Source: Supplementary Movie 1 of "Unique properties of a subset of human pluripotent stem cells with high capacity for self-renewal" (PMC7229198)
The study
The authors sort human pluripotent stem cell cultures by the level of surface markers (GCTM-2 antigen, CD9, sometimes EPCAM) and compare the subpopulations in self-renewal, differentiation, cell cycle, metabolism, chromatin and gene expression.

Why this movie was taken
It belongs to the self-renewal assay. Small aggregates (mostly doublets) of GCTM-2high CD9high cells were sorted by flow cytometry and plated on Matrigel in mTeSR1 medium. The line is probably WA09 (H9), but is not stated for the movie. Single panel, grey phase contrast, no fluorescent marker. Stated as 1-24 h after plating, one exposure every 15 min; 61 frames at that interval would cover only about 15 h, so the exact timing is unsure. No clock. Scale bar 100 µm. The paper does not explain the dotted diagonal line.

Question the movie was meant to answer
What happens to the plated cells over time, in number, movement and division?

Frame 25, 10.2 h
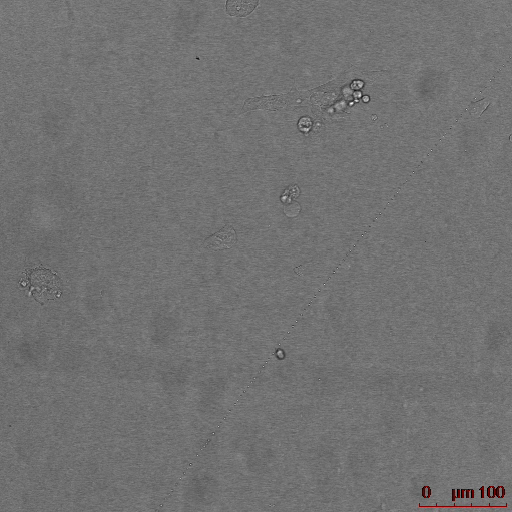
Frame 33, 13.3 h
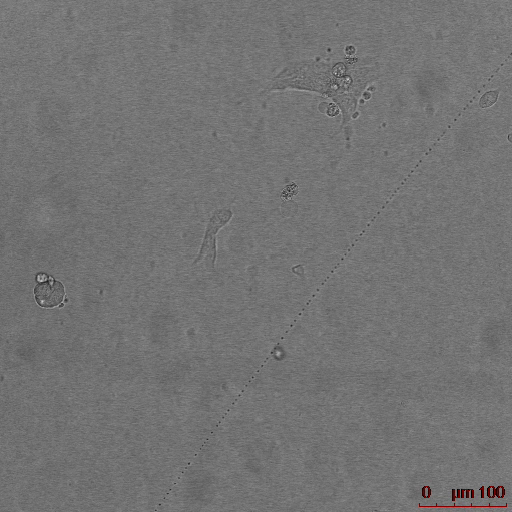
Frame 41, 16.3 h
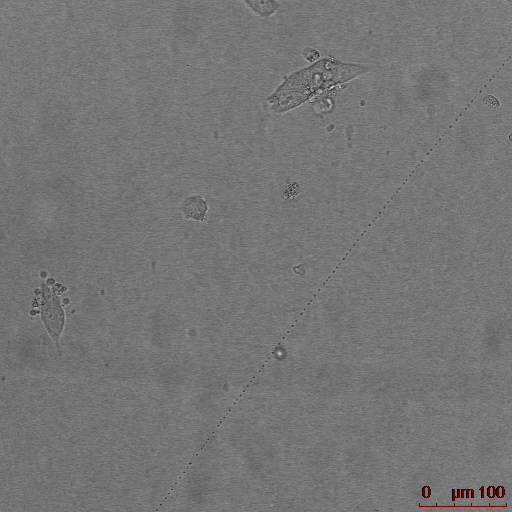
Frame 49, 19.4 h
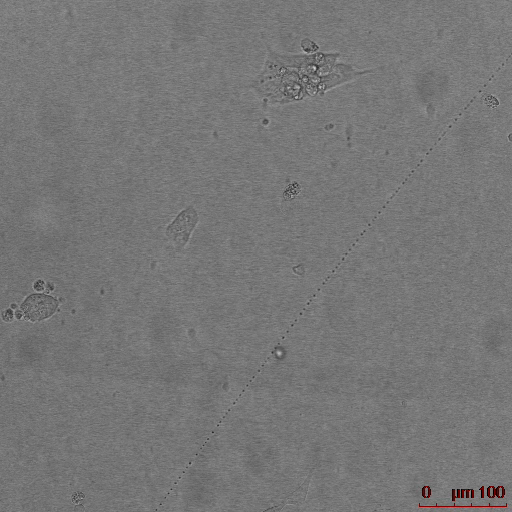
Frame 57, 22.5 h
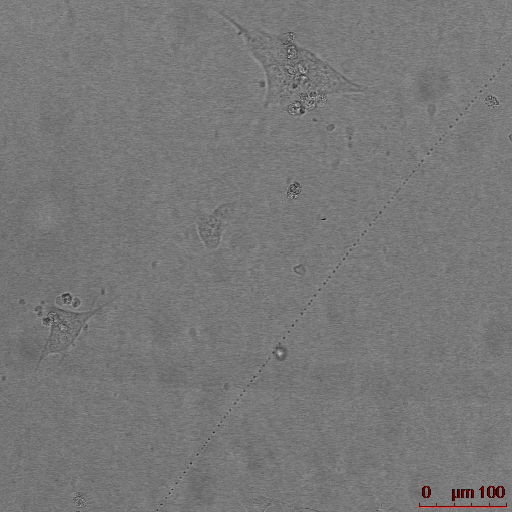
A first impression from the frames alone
About ten rounds of whole-surface blebbing and respreading, like a relaxation oscillator. Seen: lobed or blebbing states recur (for example 10.2, 11.3, 12.5, 14.0, 16.0, 17.1, 18.6, 19.8 and 23.2 h) with smooth or spread states between. Established: dissociated human pluripotent cells bleb through ROCK and myosin, usually described as an early response to dissociation. Recurrence this late, with full respreading between bouts, is less expected. Inference: adhesion builds up, contractility rises, adhesions fail, and the cortex then resets. With one frame per label interval, faster cycles could be aliased.

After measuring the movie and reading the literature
Stem cells bleb and recover repeatedly, hours later
Hours after plating, four of the seven small groups of human stem cells examined covered themselves in bubbles, became smooth and then bubbled again; no regular clock was shown, and the cause, perhaps the fading of a drug given before sorting, was not tested.

The claims that could not be tested come first. There is no drug arm, myosin reporter or viability marker, and frames are 15-23 min apart. Mechanism and fast timing are therefore inference. The tests for a rhythm that could be run did not support one.

Human pluripotent stem cells often bleb after dissociation: the cortex contracts and membrane balloons out. In Movie 1 the left group was said to do this about ten times, late, as an oscillator that builds up and resets.

Recurrence is real. Seven of the 40 frames from 22 to 61 show unmistakable blebbing over the whole surface (22, 31, 40, 43, 47, 50, 59), with smooth or spread states between. Eight more are partial, clumped or out of focus; adding them gives about ten bouts. Across both movies, 4 of 7 groups that I examined blebbed, became smooth and blebbed again: 1 of 4 in Movie 1 and 3 of 3 in Movie 2. Clear spreading between repeated bouts was seen in only one.

The oscillator is not supported. Intervals of 9,9,3,4,3,9 frames are no more regular than chance, and switches between states match chance, 20 against 19.8. The generous list favours a 3-frame spacing, but rests on weak frames. Continuous measures show no period, though spike injection shows they would miss a modest one. A Movie 2 group blebbed for about twelve frames without reset.

Nor is the left group one cell: about five merge into it by frame 20, and debris from frame 30 suggests deaths. Turn-taking may contribute. One isolated cell in Movie 2 helps: it blebs at 29, 32 and 34, is smooth between, then divides. Two cautions apply. The bout at 34 may belong to entry into division, and the progeny blebbed again and ended as round, probably dead bodies.

Why late? Cells spent 24 h in the ROCK inhibitor Y-27632 before sorting and were plated in mTeSR1 with none mentioned; early cells look stringy, as described for inhibitor-treated hESC. Fading inhibition would fit, but onset is staggered from about frame 10 to 29 or later, which counts against a simple shared trigger.

The paper's text does not mention blebbing in these movies, and Fig. 1b has only 1 h and 24 h stills. The nearest paper opened, PMC6414319, describes reversible hESC blebbing that usually ends within an hour, before attachment. PMC4110749 reports continuing deaths after division. What remains is modest: blebbing that returns many hours after attachment, in a few groups from one movie per sorted population.

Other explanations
1. Relaxation oscillator with adhesion build-up and reset (about 7%). For: six of nine generous intervals are 3 frames; spreading at 54-58 precedes collapse at 59. Against: definite events and run count match chance; several bouts follow compact states; one spell of about 12 frames without reset in movie 2. The cycle itself needs faster imaging.

2. Different cells taking turns (about 35% as a contributor to the left group). For: about five cells merged. Against as a full account: the whole outline blebs at 22, 31, 43, 47, 59, and one isolated cell shows recurrence.

3. Apoptosis and shed bodies (about 50% for frames 30-36; as the whole explanation, about 10%). For: debris accumulates from frame 30; several movie 2 cells end as round bodies. Against: spreading at 38-39, 44 and 54-58; division of the movie 2 cell.

4. Surplus membrane stored as blebs on abrupt rounding (about 30% as a contributor). PMC4807848 shows several-fold excess surface on rounding. For: segmented area falls from 2766 to 1844 px between frames 58 and 59 (debris partly included). Against: most other bouts show no comparable fall.

5. Pre-mitotic or mitotic blebbing. Fits movie 2's isolated cell at 34 best, since rounding and division follow at 35-38; 29 and 32 are less easily explained. It weakens that cell as evidence. No division is seen in the left group of movie 1 after frame 20.

6. Shared disturbance or focus (under 5% for the series; possible for frame 40).

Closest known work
Nearest: PMC6414319 (opened by passages), dynamic blebbing of hESC on Matrigel. Same: reversible blebbing, then attachment and spreading, distinct from apoptotic blebbing, controlled by myosin II; blebs also pinch off. Differs: imaged in the first 100-240 min, usually over within an hour, before attachment. Left as new: return of blebbing after attachment, many hours later, in 4 of 7 groups. The passages read do not describe this; I did not read the whole paper.
PMC4110749 (opened by passages): hESC time-lapse after plating; daughters often die after division, eased by Y-27632, with actomyosin contraction cited. Same setting and the same fate as movie 2's isolated cell; no blebbing passage found.
PMC4585647 (opened by passages): hPSC time-lapse; only methods passages matched.
PMC4807848 (opened by passages): surplus membrane in bleb-like protrusions on rounding in CHO and 3T3; cites earlier work on periodically protruding rounded cells.
PMC7710677 (opened by passages): local Rho/myosin contraction pulses in U2OS, not whole-cell collapse.
Not opened, abstract only: PMC11378911, PMC5511046.

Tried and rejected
- Autocorrelation of area, roundness and texture: no peak, low power by spike injection.
- Phase coherence: significant only for the generous list with focus-shifted and debris-clumped frames.
- State-run test: same as chance.
- Segmentation of the left group merges debris with cell body; area after frame 30 is not trusted except for large changes.
- Segmentation of movie 2's isolated cell fails when faint (frames 22-27), so its bouts were read by eye.
- Other groups were scored by eye, unblinded, some in sampled frames only.
- Duplicate or spliced frames: rejected.
- The bead measure in a check missed its target; focus was judged from debris polarity.
- My first draft gave 75% to blebbing and drug washout together; these are now separated because staggered onset counts against washout.

